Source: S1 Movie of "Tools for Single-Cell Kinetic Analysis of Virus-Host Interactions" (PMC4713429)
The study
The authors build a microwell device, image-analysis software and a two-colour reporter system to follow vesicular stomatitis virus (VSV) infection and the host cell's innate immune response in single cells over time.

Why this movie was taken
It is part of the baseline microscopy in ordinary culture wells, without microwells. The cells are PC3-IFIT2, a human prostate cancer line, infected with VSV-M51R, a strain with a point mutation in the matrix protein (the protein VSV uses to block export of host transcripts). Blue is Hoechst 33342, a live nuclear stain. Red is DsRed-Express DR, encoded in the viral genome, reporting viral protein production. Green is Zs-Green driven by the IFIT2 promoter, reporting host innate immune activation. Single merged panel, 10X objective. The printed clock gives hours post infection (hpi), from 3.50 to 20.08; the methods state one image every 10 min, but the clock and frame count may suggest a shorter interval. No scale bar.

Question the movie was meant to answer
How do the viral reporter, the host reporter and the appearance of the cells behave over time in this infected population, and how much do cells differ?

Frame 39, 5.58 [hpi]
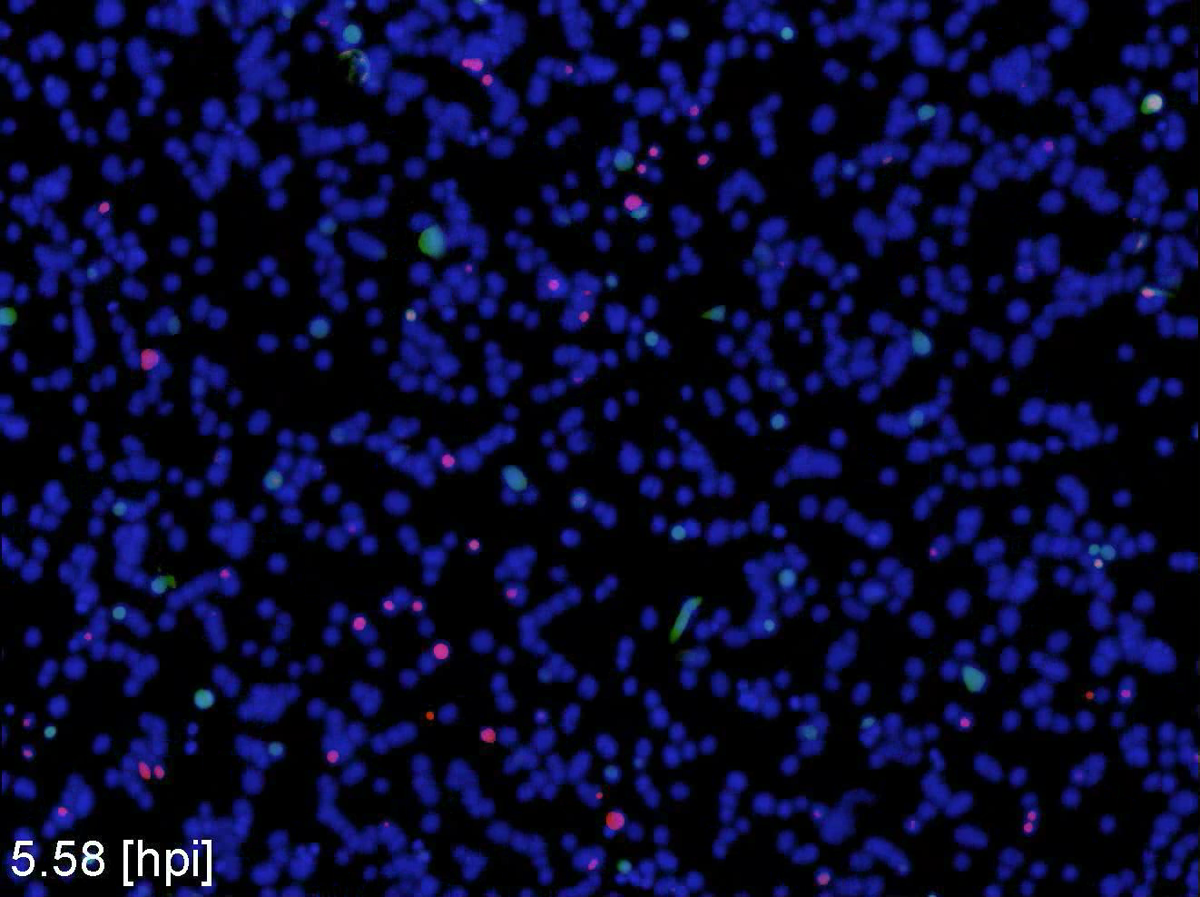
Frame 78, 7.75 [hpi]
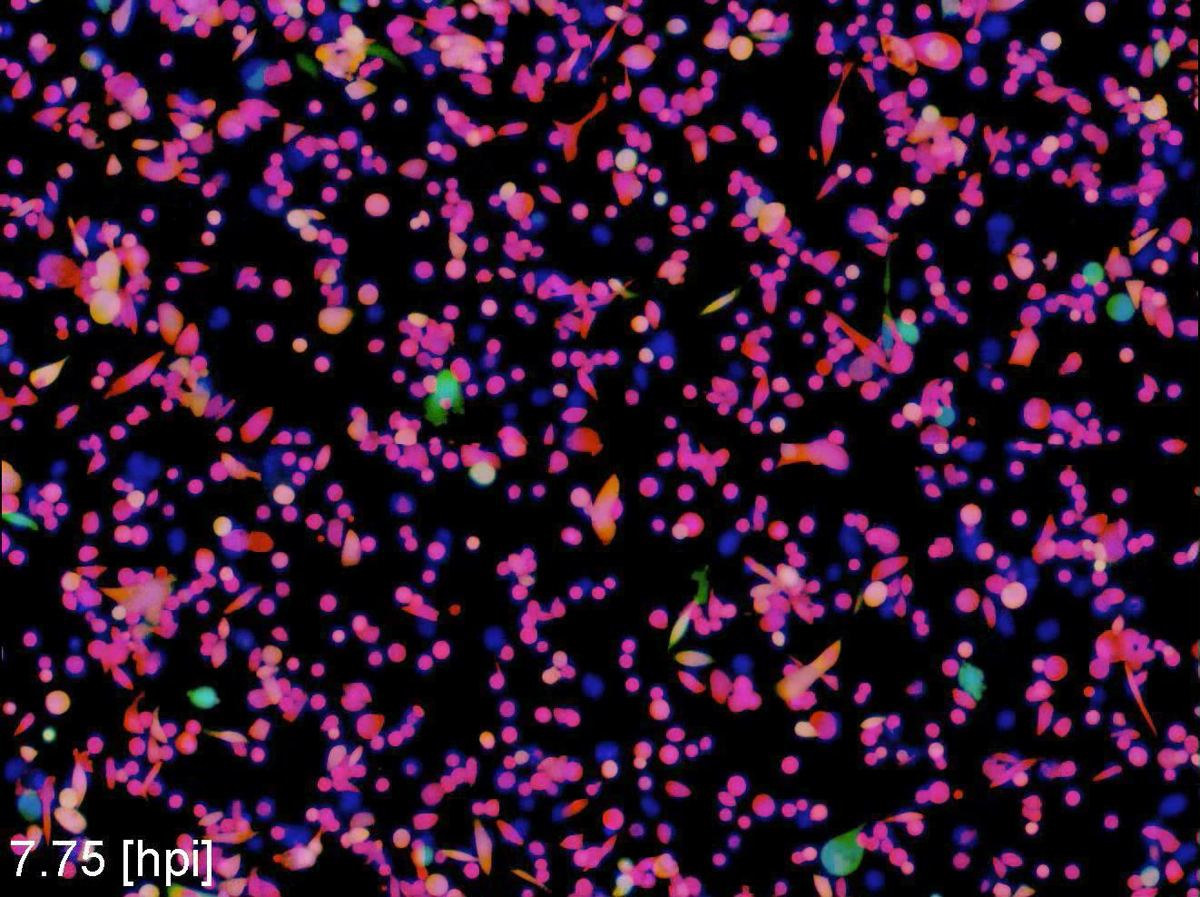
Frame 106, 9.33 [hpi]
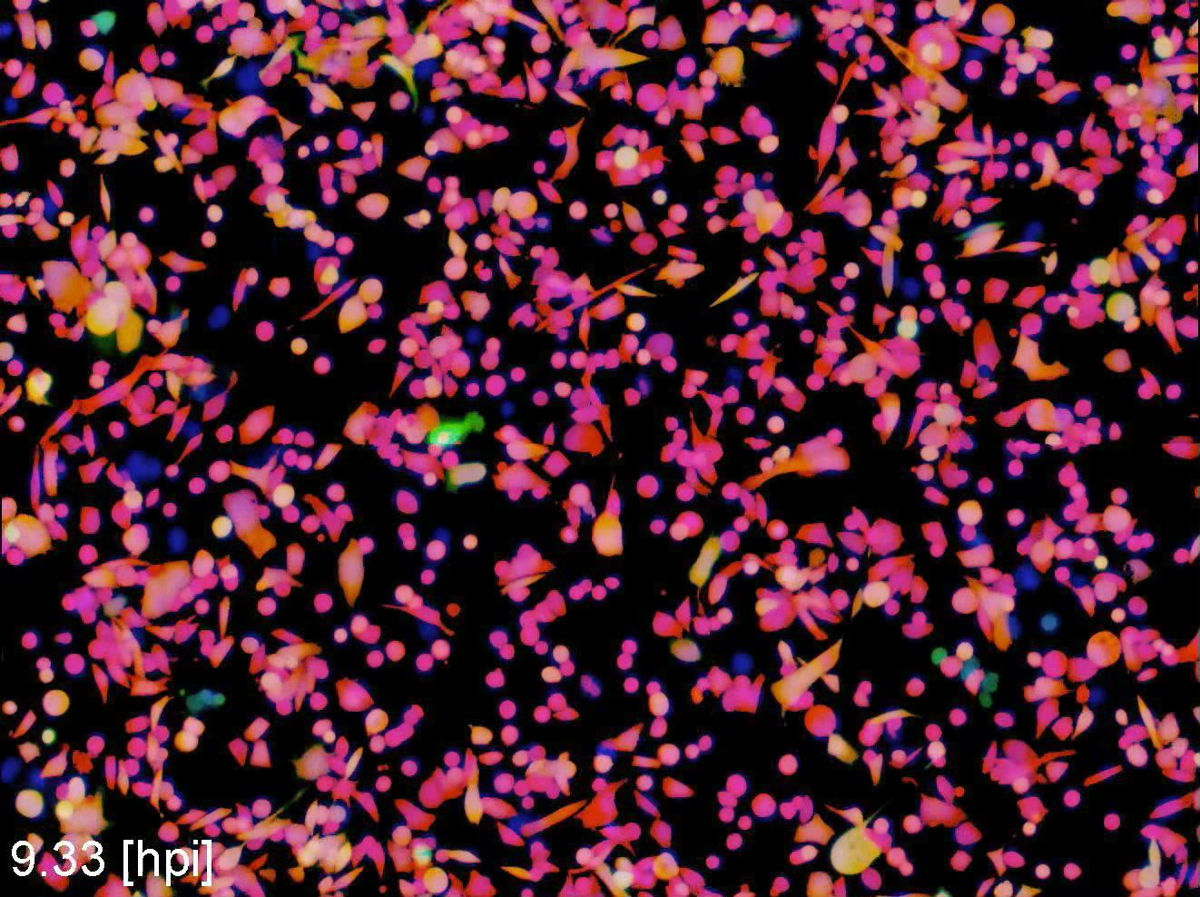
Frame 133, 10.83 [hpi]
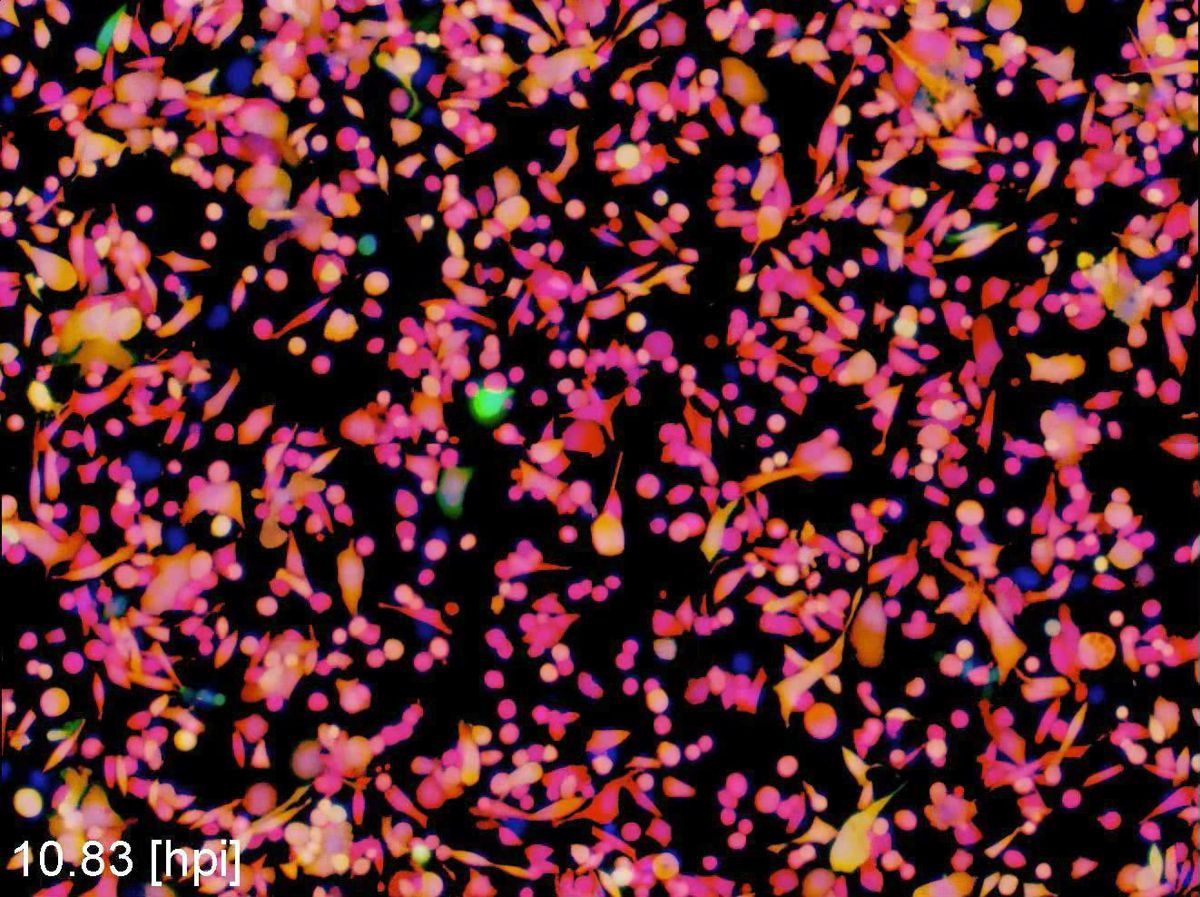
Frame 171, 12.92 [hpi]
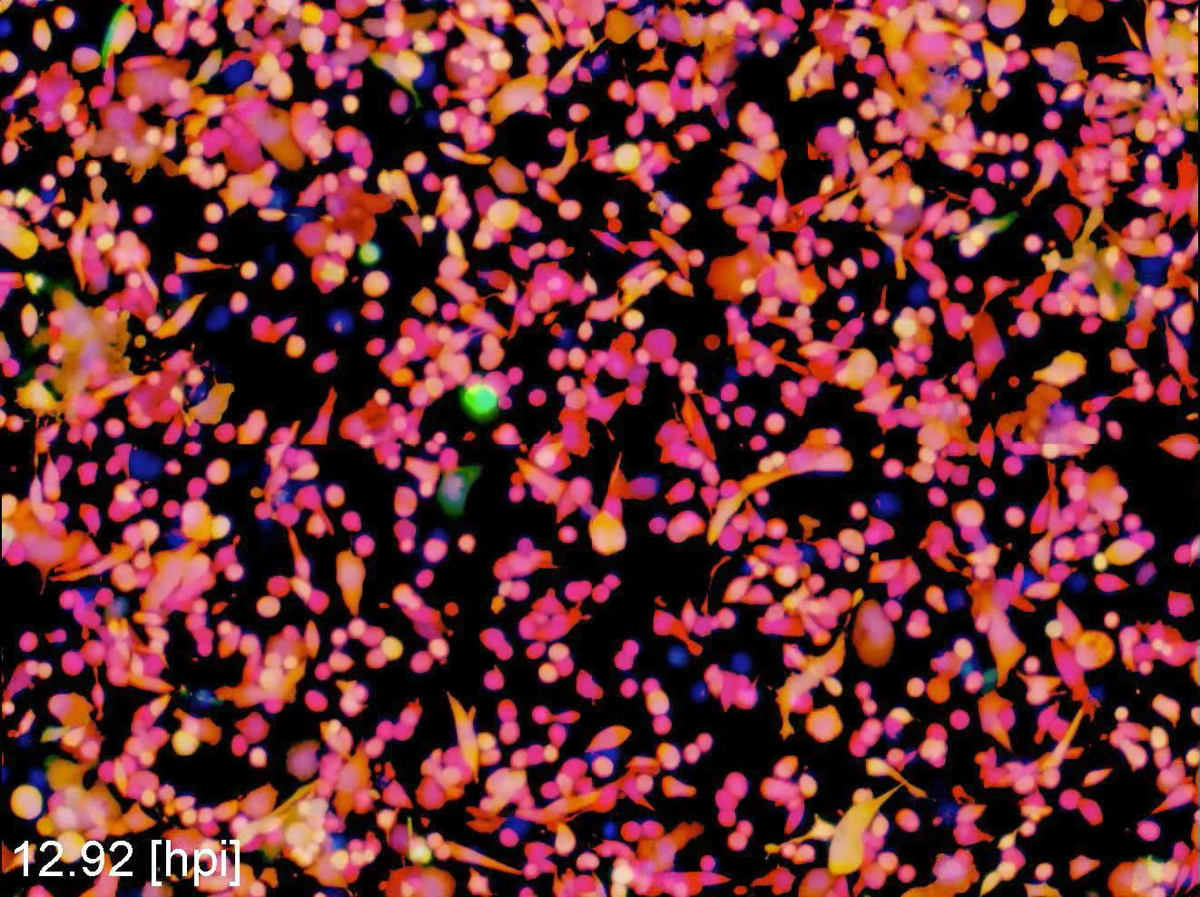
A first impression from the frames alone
The cells that hold ZsGreen for hours without clear DsRed end by breaking into lobes. Seen: the first responder shows ZsGreen from about 4.4 hpi with no obvious DsRed and lobes from about 14.5 hpi. The elongated ZsGreen-rich cell contracts by 14.0 and lobes by 14.8. Two small ZsGreen cells break up by about 9.3 hpi without clear DsRed. Many DsRed-positive neighbours meanwhile persist as intact-looking round bodies. Established: RIG-I/IRF3 signalling can trigger apoptosis as well as IFIT induction. Inference: a strong early alarm may abort viral expression at the cost of the cell, whereas cells overrun by virus keep their contents. Undetected virus is the main alternative. The set is small and was picked because it is conspicuous.

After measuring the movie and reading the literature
Alarm-first cells burst, but virus-lit neighbours burst too
Four picked cells that lit the host alarm reporter with little or no visible virus reporter all broke up, but so did about 8 of 19 cells that lit the alarm first and then the virus reporter, so the movie does not show that a strong early alarm is what ends the cell.

What would decide this could not be run: raw channels with every alarm-positive cell followed, images of uninfected wells, and a caspase, viral RNA or pathway test. What follows is description.

The first reader noticed that cells lit by the host alarm reporter, without clear virus reporter, end in lobes, and proposed that a strong early alarm sacrifices the cell to stop the virus.

The lobing is real in all four named cells. Two small cells low in the field bleb at about 7.3 and 7.8-8.2 hpi and fall apart. The brightest stays compact until 14.4 hpi and then spreads to about 2.6 times its area. The upper-left cell contracts at f197 and lobes soon after. The field does not drift.

The lack of virus reporter holds in three of the four. Green is drawn with a third as much red, so I subtracted that colour. Three cells keep a residual near zero; the upper-left cell gains red about 1.7 h before lobing, though red neighbours touch it. Weak DsRed cannot be excluded. The paper's quantified plots do contain bright ZsGreen cells below the RFP threshold, but not identifiably these.

The contrast with virus-lit cells is only partly right. Of 19 cells that lit green first and then turned DsRed-positive, about eight broke up by f178, several before the two late green-only cells. Of 48 random compact DsRed-positive objects, most stayed round, as the reader said, yet about 10 to 14 lobed or lost their contents by the end. In the microwell movie one green-only cell emptied into its well at about 14.5 hpi; about a dozen red or yellow wells did so by 26.3 hpi. The source paper reports lysis as common and plots a red-dominant example.

Several measurements go against my reading. Four of four is more than either comparison group. The two small cells die earlier than the DsRed-positive breakups I scored. The microwell green-only cell was among the first to rupture. But the four were picked, the sets were chosen differently, and a cell that dies at 7 hpi has no chance to turn red later. Uninfected wells also hold about 1% green cells whose fate is unseen.

I think a shared cytopathic ending is likeliest (about 60%), made conspicuous by colour. Infection of the three red-free cells is inferred from the MOI of 5-10, not seen. Alarm-driven death stays possible for the early cells and is untested.

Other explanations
1. Alarm-driven death before viral expression, about 18%. For: 2 of 4 named cells die early with no red residual; the S5 cell is early. A link of IFIT2/IRF3 to apoptosis is established knowledge, not tested here. Against: the brightest cell lives about 9-10 h after its first detected green; most of the 50 early ZsGreen tracks turn DsRed+; S5 nucleus stays as one spot.
2. Selection by outcome, very likely contributing to the contrast whatever the mechanism. A cell that dies at 7-8 hpi cannot later turn DsRed+, and one that turns DsRed+ leaves the class; the four were picked as conspicuous.
3. Pre-existing ZsGreen-on cells dying irrespective of virus, about 12%. For: 0.7-1.5% ZsGreen+ cells in mock wells, mean 41-64 au; 'always on' cell in Fig 8e. Against: the ZsGreen+/DsRed- gate mean rises from 55 to 1,172 au in infected wells. Mock morphology untested.
4. Display or overlap artefact for the lobes, under 5%: lobes detach, persist, and the field does not drift.

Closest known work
Nearest opened: PMC4713429 (source), which reports lysis and ZsGreen-first cells separately and does not link them. Left as new: only the description of how four such cells end.
PMC10627821 (opened, keyword passages): EMCV single-cell imaging; IFIT1-positive cells have slower replication and lower viral load. Same: alarm-positive, low-virus cells. Differs: virus and cell; no earlier death of these cells in the passages read.
PMC12846485 (abstract only, not opened): PC3 cells resist VSV through constitutive antiviral genes and NF-kB; relevant to basal ZsGreen, not to lobing.
PMC3355090 (abstract only, not opened): Ifit2 protects mice from VSV; not cell fate here.

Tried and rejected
- Raw red in green cells as DsRed: rejected, most is the display colour of ZsGreen.
- Automated tracking of green-dominant objects (81 tracks): fragments in crowding; used for candidates only.
- Automated S5 fill detection: 15 events, but several are bright cells rather than filled wells, and it flags the green-only cell at f25 although it ruptures at f32; replaced by visual counts from checks.
- S3/S4 for single-cell fate: no identity or morphology.
- No p-value or survival curve: classes defined partly by outcome, sets picked differently.
- The literature searches found no direct test of death by reporter order; they cover only titles and abstracts in the open set.

